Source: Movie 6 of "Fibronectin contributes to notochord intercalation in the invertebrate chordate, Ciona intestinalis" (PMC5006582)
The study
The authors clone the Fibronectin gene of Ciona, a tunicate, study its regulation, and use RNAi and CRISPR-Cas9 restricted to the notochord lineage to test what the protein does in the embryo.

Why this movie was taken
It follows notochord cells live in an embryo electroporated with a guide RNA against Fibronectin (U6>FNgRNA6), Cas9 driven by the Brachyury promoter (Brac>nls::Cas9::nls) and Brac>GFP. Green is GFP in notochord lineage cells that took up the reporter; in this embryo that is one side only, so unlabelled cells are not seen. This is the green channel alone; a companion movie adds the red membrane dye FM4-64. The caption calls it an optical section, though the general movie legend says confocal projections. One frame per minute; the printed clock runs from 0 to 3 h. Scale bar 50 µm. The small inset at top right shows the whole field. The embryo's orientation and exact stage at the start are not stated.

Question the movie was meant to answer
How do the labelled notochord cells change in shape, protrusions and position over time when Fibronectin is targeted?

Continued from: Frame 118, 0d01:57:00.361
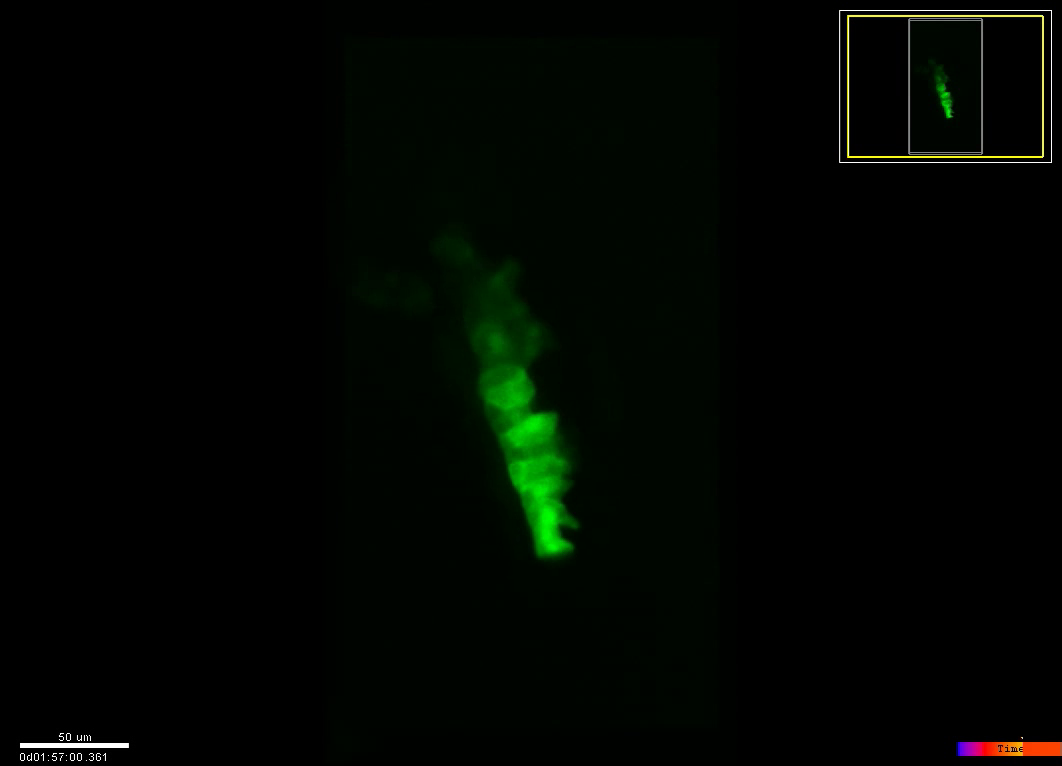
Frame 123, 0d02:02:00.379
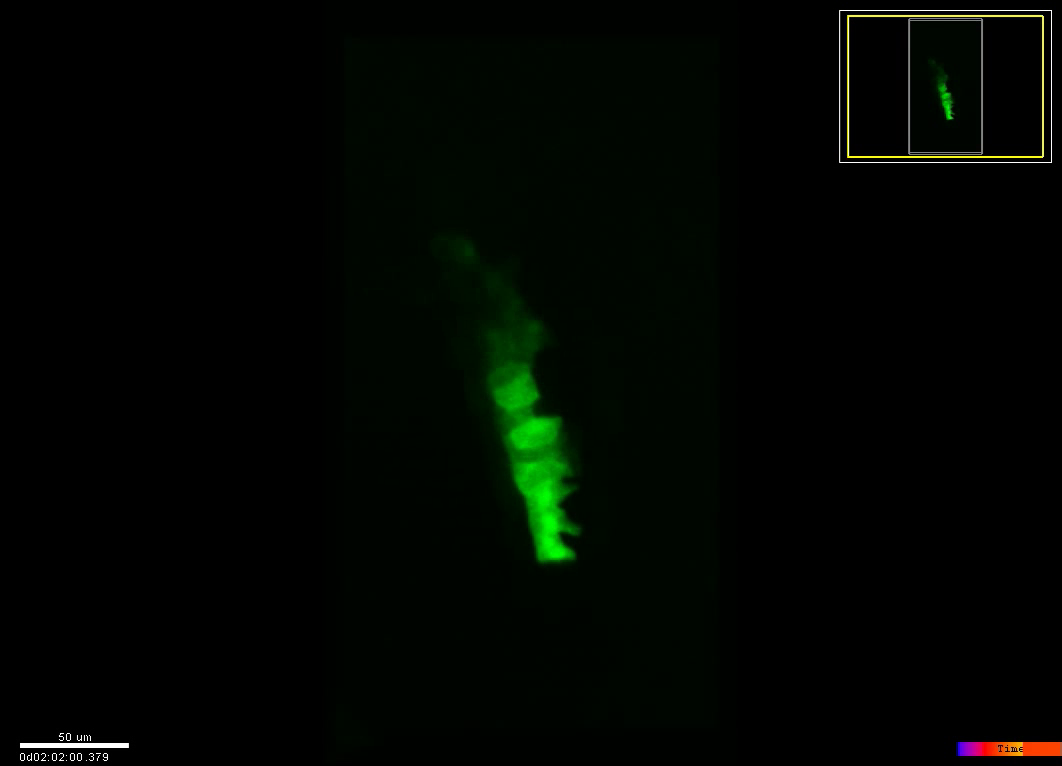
The labelled notochord cells continue to interdigitate, but the group barely lengthens over these five minutes, staying near 157 µm. On the toothed edge, a projection between the wedge and the tip becomes distinct from about 2 h, joining the two already near the tip. The teeth are spaced roughly 10–20 µm apart, as expected if unlabelled cells fit between them, while the opposite edge stays smooth. The wedge now looks more like a short, crosswise block, bounded toward the tip by a narrow dim band that spans most of the rod. Its knob-side neighbour becomes more barrel-shaped. Both fit progress toward stacked discs, although a slight roll of the embryo could also reveal these profiles.

In the last minute the cells between the knob and the barrel-shaped cell fade by about a third and the side patches by half, while the knob and the tip keep their brightness. The companion section loses half its GFP everywhere in that same minute, with the membrane dye steady, so a drop in GFP detection that reached only some depths is likelier than cell movement. The apparent thinning of the trunk end is therefore not evidence that it converged, or that Fibronectin targeting affects it.

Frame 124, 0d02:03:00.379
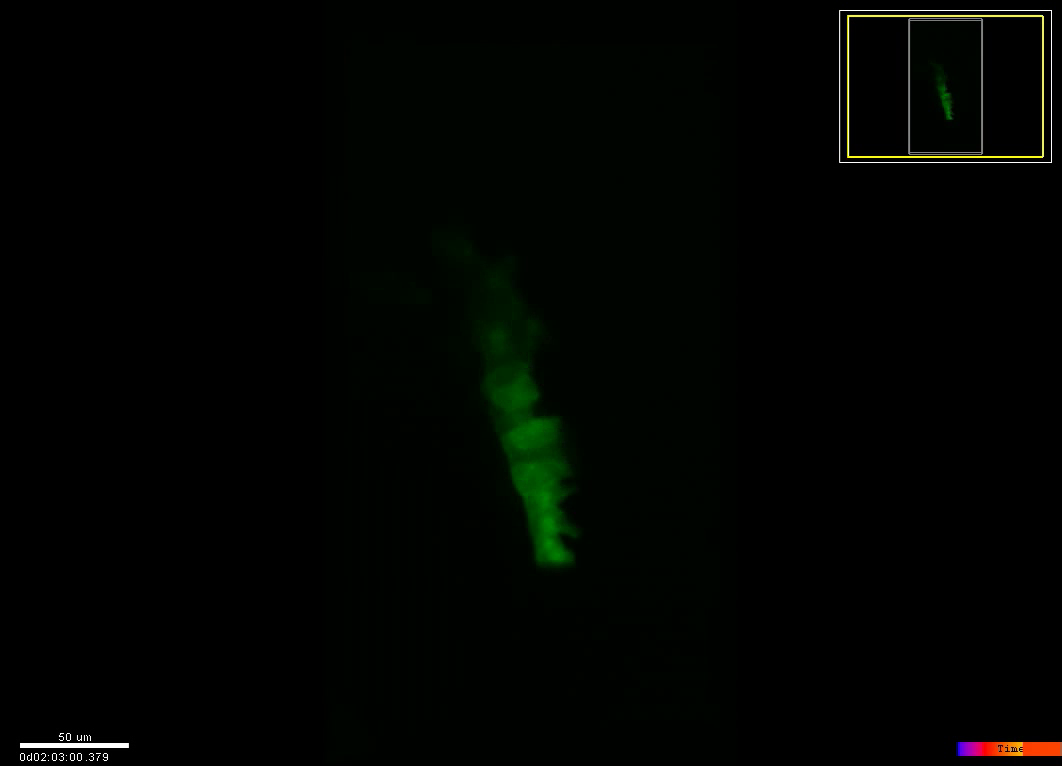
The labelled notochord cells hold their arrangement over this minute. The group stays near 157 µm long, and the teeth, the crosswise block and its barrel-shaped neighbour all keep their places, so the interdigitated contacts are stable at this time scale. The block and its neighbour shift by no more than about 2 µm toward the smooth flank, too little to count as intercalation.

GFP falls by roughly half in the block, the tip and the knob. Protein turnover or cell damage would not act so fast and evenly, and the membrane dye in the companion movie does not change, so GFP excitation or detection dropped; the softer tooth edges do not show protrusions retracting.

Toward the trunk, a small rounded profile appears on the smooth-flank side and the relative brightness of the lobes changes. The result is the same pattern these cells had two minutes ago, only dimmer, so the cells did not move: this region had simply dimmed a minute before the rest. They still lie side by side, and this adds no evidence about Fibronectin.

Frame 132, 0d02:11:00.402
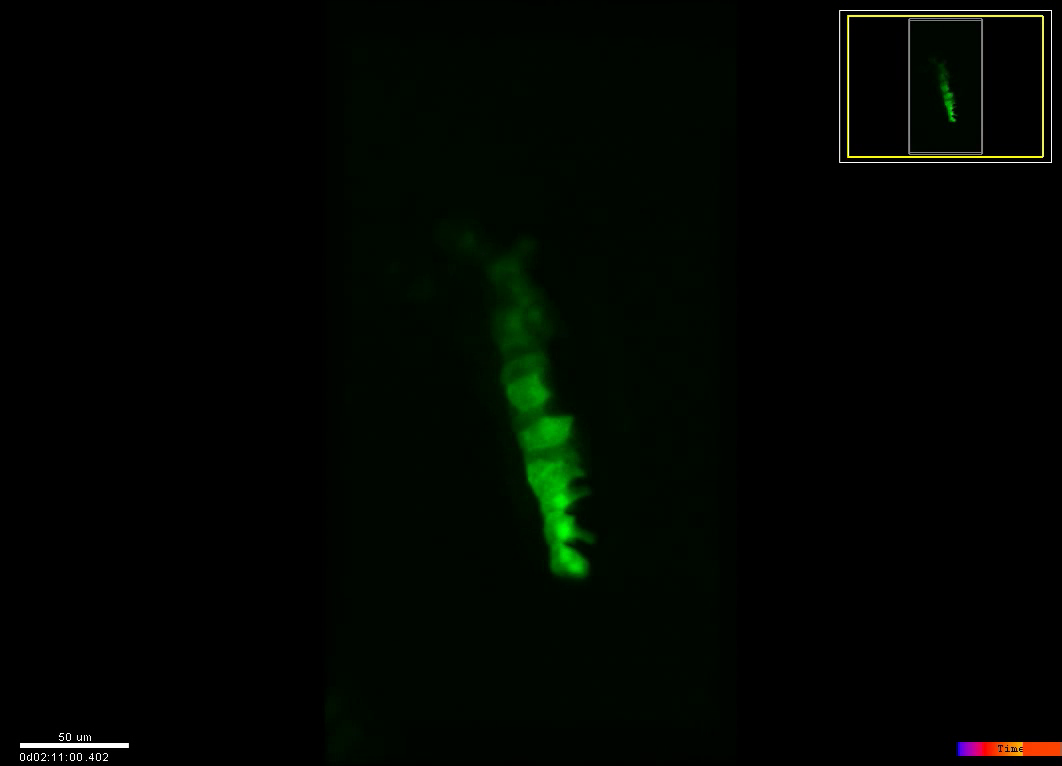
The labelled notochord cells near the tip deepen their interdigitation. Their toothed-side ends, blunt a few minutes ago, resolve into slender, curved processes roughly 8–10 µm long, separated by rounder clefts, while their broader bodies stay along the opposite flank. Such wedges are expected of cells that have partly crossed the midline, with unlabelled partners probably pressing into the clefts. These shapes sharpen before GFP rises strongly in the last few minutes, so detection alone does not create them. The processes could be active protrusions or cell ends thinned by squeezing neighbours.

The endmost cell rounds up behind a narrow waist, and the distance from the crosswise block to the tip grows by about 5 µm. Block and barrel-shaped neighbour keep their spacing, so extension here is local. The whole rod also drifts several micrometres sideways, probably as the embryo shifts.

The trunk end looks slightly slimmer, but brighter signal may explain that. Its fork is not new branching: one prong is the old knob, lying to the side within the trunk, and the other is a lobe from the flank beside it. The knob may be notochord cells left off the axis or leaky reporter expression in another tissue. Tapered cell ends alone cannot distinguish normal intercalation in progress from incomplete intercalation after Fibronectin targeting.

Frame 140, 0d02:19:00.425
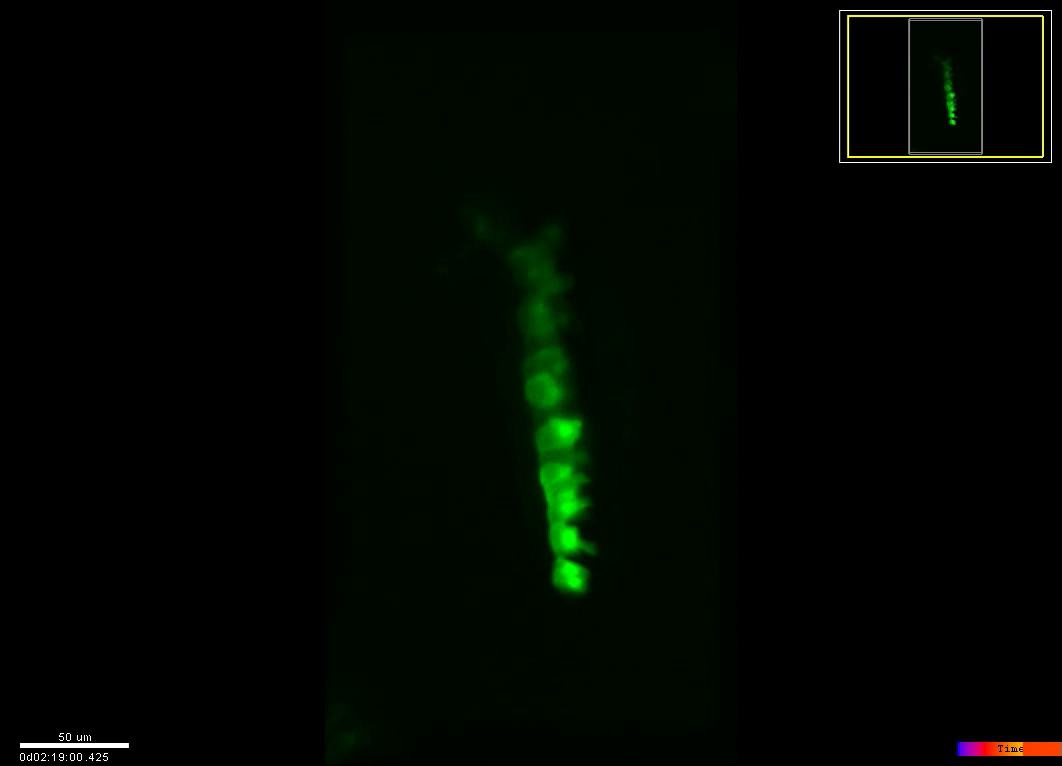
The labelled notochord cells spread apart along the axis as intercalation continues, adding roughly 10 µm to the group in eight minutes. The endmost cell separates most clearly: its narrow waist thins, and by 2 h 18–19 min a dark gap runs between it and its neighbour. The gap between the crosswise block and its barrel-shaped neighbour also darkens and widens slightly. Unlabelled cells from the other side probably fill these spaces, producing the alternating order expected of a forming single file, although this channel cannot show them.

The barrel-shaped cell becomes rounder and narrower, and the processes in the middle of the toothed edge grow shorter and blunter, whereas the slender one beside the endmost cell persists. They may be retracting as cell bodies move across, or turning out of view as the rod rotates slightly.

Extension is no longer confined to the tip: the dim end also lengthens and slims, weakening the idea that it is stalled. Its forked end remains irregular, and no Fibronectin effect can be assigned.

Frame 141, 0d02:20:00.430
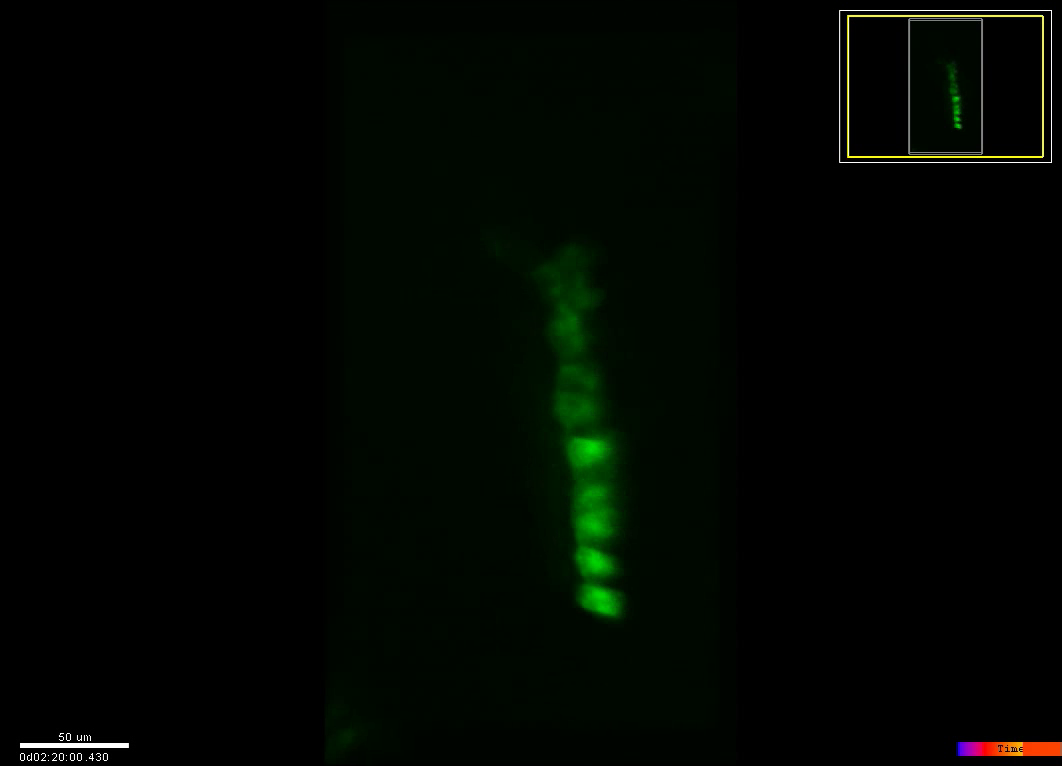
The labelled notochord cells keep their order along the rod while the whole rod shifts about 15 µm, its cells moving in much the same direction within this minute. The companion membrane channel shows the entire embryo moving by the same amount, with the outline of trunk and tail changing, while a neighbouring embryo stays still. The embryo therefore rolled or slid as a body; intercalating cells would not migrate together that fast. The distance from the crosswise block to the endmost cell grows by only about 3 µm, too little to separate extension from tilt.

The slender processes disappear and the cells near the tip now look like smooth, slightly slanted blocks, with dark gaps on both sides of the next-to-last cell. Their simultaneous disappearance, with softer edges and lower GFP, points to a new viewing angle and optical level, not retraction. This level may pass through broader parts of cells that already span much of the rod, so the tapering seen earlier may describe only one view. The trunk end remains irregular, and no Fibronectin effect can be read from this jump.

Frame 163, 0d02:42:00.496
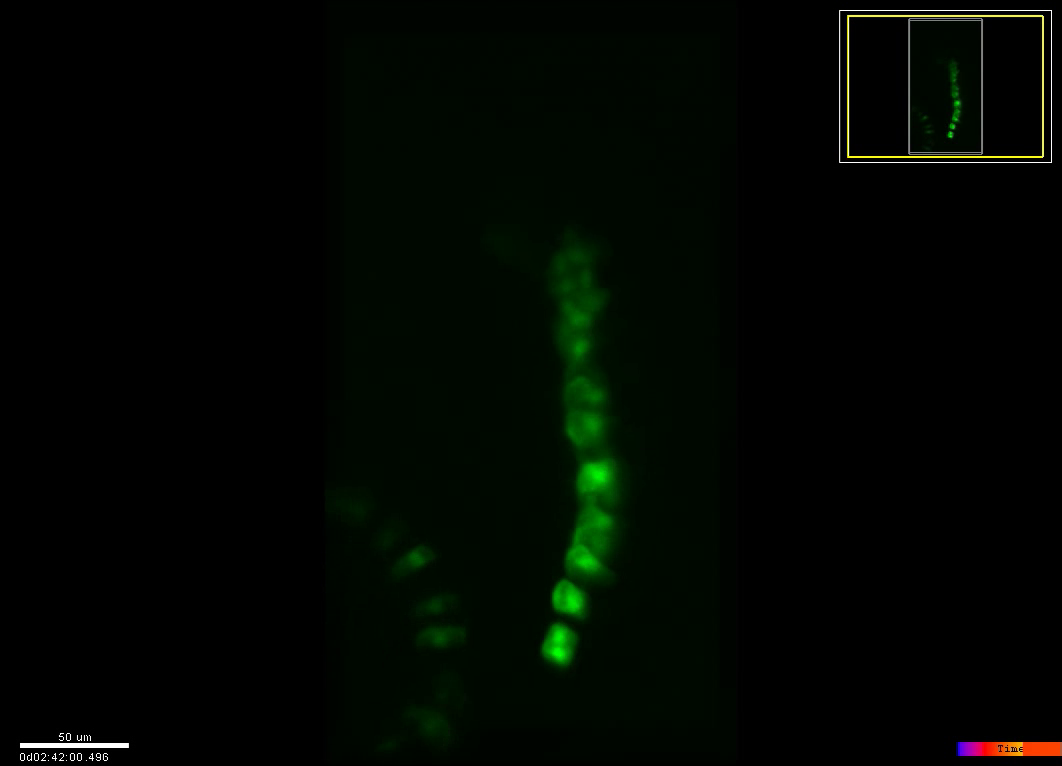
The labelled notochord cells now drive or accommodate elongation of a narrow rod, which lengthens from about 172 to a little over 200 µm along its curve and bends. The endmost cell changes from a slanted crosswise block (about 20 by 14 µm) to one slightly longer along the axis, and its gap from its neighbour stays sharp. Lengthening of single cells may therefore now add to intercalation, though a tilt could also alter this profile.

The rod stays nearly straight until about 2 h 27 min, then its tip swings steadily sideways. In normal tailbuds the tail flexes ventrally, partly through notochord actomyosin contraction. The bend starts while the nearest visible embryo is still more than 60 µm away, so active bending probably begins it. A second embryo reaches the tail tip from the other side at about 2 h 35 min and may push it further; the first closes to within about 6 µm by 2 h 41 min. Pointed wedges reappear just before the last two cells, confirming that the smooth blocks at 2 h 20 min reflected how the rod was viewed.

One prong of the trunk end's fork, the old knob, fades to a faint patch beside the rod. The rest stays about 20 µm wide, with small profiles side by side, so it has not clearly narrowed. An arc of crosswise labelled cells comes into view inside the first embryo's tail: another notochord. No Fibronectin effect can be assigned.

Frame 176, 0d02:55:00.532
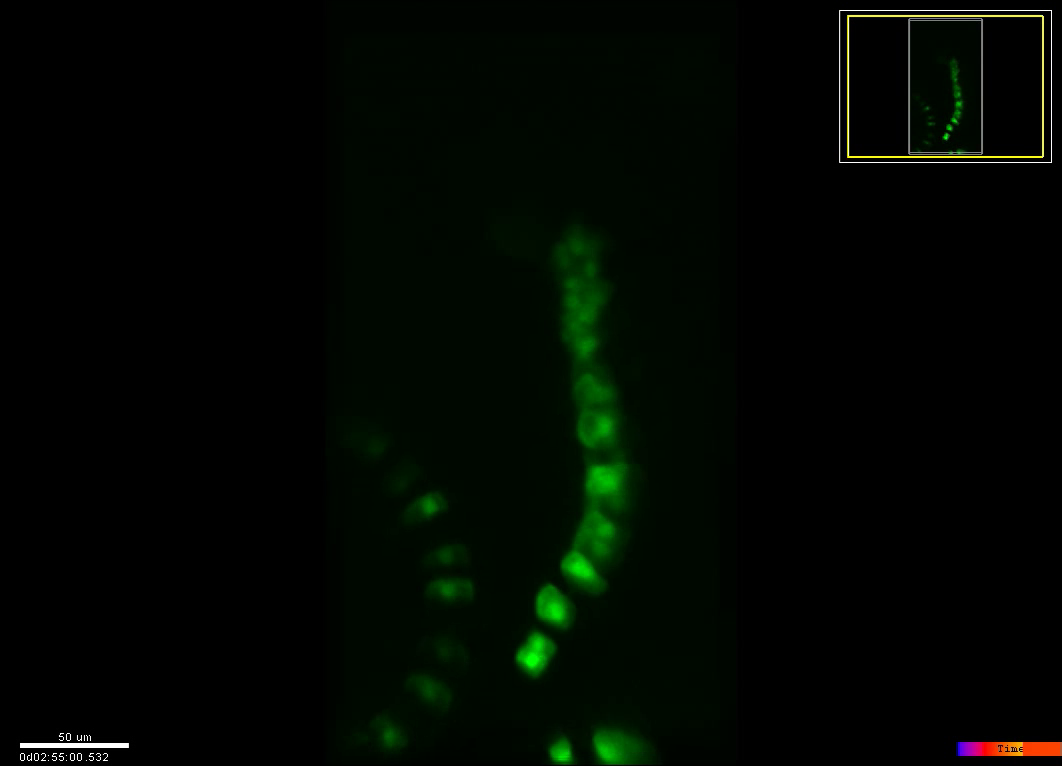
The notochord rod bends further while its cells near the tip keep spacing out. The tip swings roughly 10 µm in the first six to eight minutes, then slows and holds its curve. The middle shifts a few micrometres the opposite way, so curvature increases and the rod does not simply pivot as a rigid body. The companion membrane channel explains the slowing: the gap to the neighbouring embryo's tail closes to a few micrometres at about 2 h 43 min, and the two then lie pressed together. Active flexion probably continues against this obstacle, but the embryo on the other side of the tip could also be pushing.

The rod gains very roughly 10 µm, partly near the tip. The slanted wedge becomes a cleaner crosswise bar, and by about 2 h 48 min a dark gap separates it from the next-to-last cell. Three labelled cells now alternate with gaps, as expected if unlabelled partners have slotted between them.

The trunk end remains mottled, with small profiles apparently side by side. That could reflect depth, regional timing or incomplete intercalation, and in the membrane channel bright speckled tissue overlaps it. The neighbouring notochord's spaced crosswise cells are no control, because its genotype is unknown.

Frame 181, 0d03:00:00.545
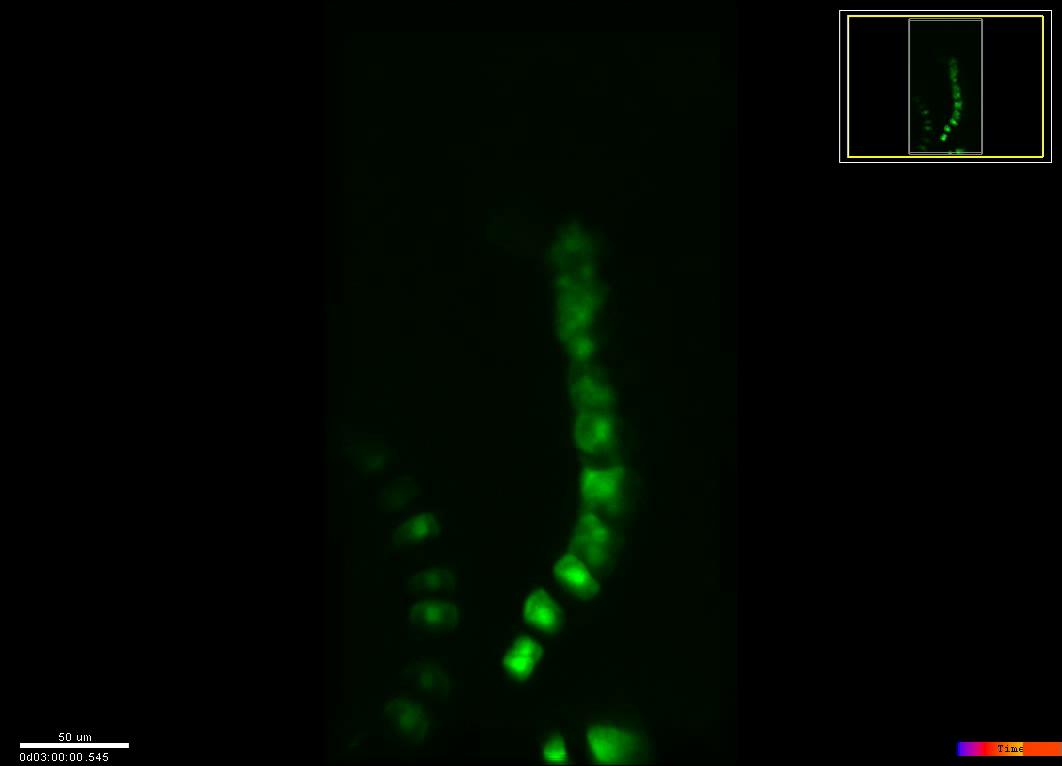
The notochord cells keep their order and bend the rod slightly further, without clear new intercalation. Displacement grows from about 1–2 µm at the trunk end to 6 µm at the tip, steadily over the five minutes, so the rod still curves as well as drifts. The neighbouring notochord slides roughly 11 µm, and labelled cells of the other embryo beyond the tip also shift toward the same side. The companion membrane channel shows the tail tip lying against both embryos. The first moves away from the tip, so it is not pushing the tail but giving way to it or moving by itself. Continued flexion, or pressure from the embryo on the far side, could carry the tip after it.

The last three labelled cells stay separated by gaps, and the stretch from the crosswise block to the tip lengthens by no more than about 3 µm, too little to count as extension. The trunk end remains mottled over about 70 µm, without a resolved single file.

Over three hours, the labelled group has gone from a broad 90 µm cluster to a narrow rod of roughly 220 µm along its curve. Substantial intercalation therefore occurred in these cells. The irregular trunk end could be a partial Fibronectin defect, regional timing or depth; the membrane channel does not resolve it either, so judging that needs a control and evidence of protein loss.

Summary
The *Ciona* notochord forms when post-mitotic cells crawl between their neighbours, turning a broad sheet into a single-file rod that drives tail elongation. Here GFP marks one side of that lineage, so unlabelled partners are inferred.

From 0 to 21 min the labelled cells rearranged within a cluster about 90 µm long, several cells wide. Between 46 and 74 min the group narrowed and lengthened slowly to about 120 µm. By 1 h 37 min the edge facing the midline was toothed with crosswise cells, while the other stayed smooth against a row of large cells, probably tail muscle, in the companion membrane channel. From 1 h 57 min to 2 h 19 min wedge-shaped cells near the tail tip spread apart and gaps opened, probably filled by unlabelled cells. By 3 h the rod was roughly 220 µm long along its curve and ended in three separated, block-like cells. It began to bend at about 2 h 27 min, before any visible embryo touched it, so active flexion is likely; contact followed at 2 h 35–45 min and may have altered the bend. The trunk end showed no resolved single file.

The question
The movie answers the descriptive question partly. Labelled cells changed from rounded or polygonal (0 min) to crosswise bars and spindles (1 h 37 min), wedges with 8–10 µm processes (2 h 11 min), then separated blocks (2 h 19 min to 3 h). Blunt and pointed projections stayed on the midline side. The slender ones were lost from view at 2 h 20 min, when the embryo rolled or slid by 15 µm, so their fate is unknown. Cells spread along the axis, more clearly at the tail tip than at the trunk end.

Whether targeting Fibronectin altered any of this is not answered: there is no control, GFP does not prove mutation, unlabelled cells may supply Fibronectin, and GFP recording changed in steps.

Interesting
1. Intercalation looked uneven along the rod: tail-tip cells separated by 2 h 19 min, while about 70 µm at the trunk end stayed mottled at 3 h. A companion embryo with reporter on both sides similarly has a few spaced cells near the tail tip and a broad, unresolved trunk-side mass. Some posterior cells intercalate even in *prickle* mutants with a severe convergence defect (PMC4892338), so order at the tip does not rule out a defect. Regional timing, partial Fibronectin loss or depth could explain it. I am moderately sure of the pattern, unsure of the cause. Full-depth membrane imaging of mutant and control-guide embryos, with Fibronectin staining, would separate these.

2. The labelled cells kept one smooth edge and one toothed edge (1 h 37 min to 2 h 19 min). This matches the polarity of normal notochord cells, flat against flanking tissue and protruding toward the far side (PMC4892338), so that polarity seems to survive in these cells, whether or not they lost Fibronectin. I am fairly sure of the asymmetry, less sure that the teeth are active protrusions. Membrane-targeted GFP, an actin reporter and staining for laminin and Fibronectin at both edges would test this.

3. Near the tip, labelled cells ended up separated by gaps (2 h 55 min to 3 h), suggesting that left and right cells alternate there. I am fairly sure of the gaps, moderately sure of their contents. Labelling each side differently would show the order, and whether loss of Fibronectin on one side makes it less regular.

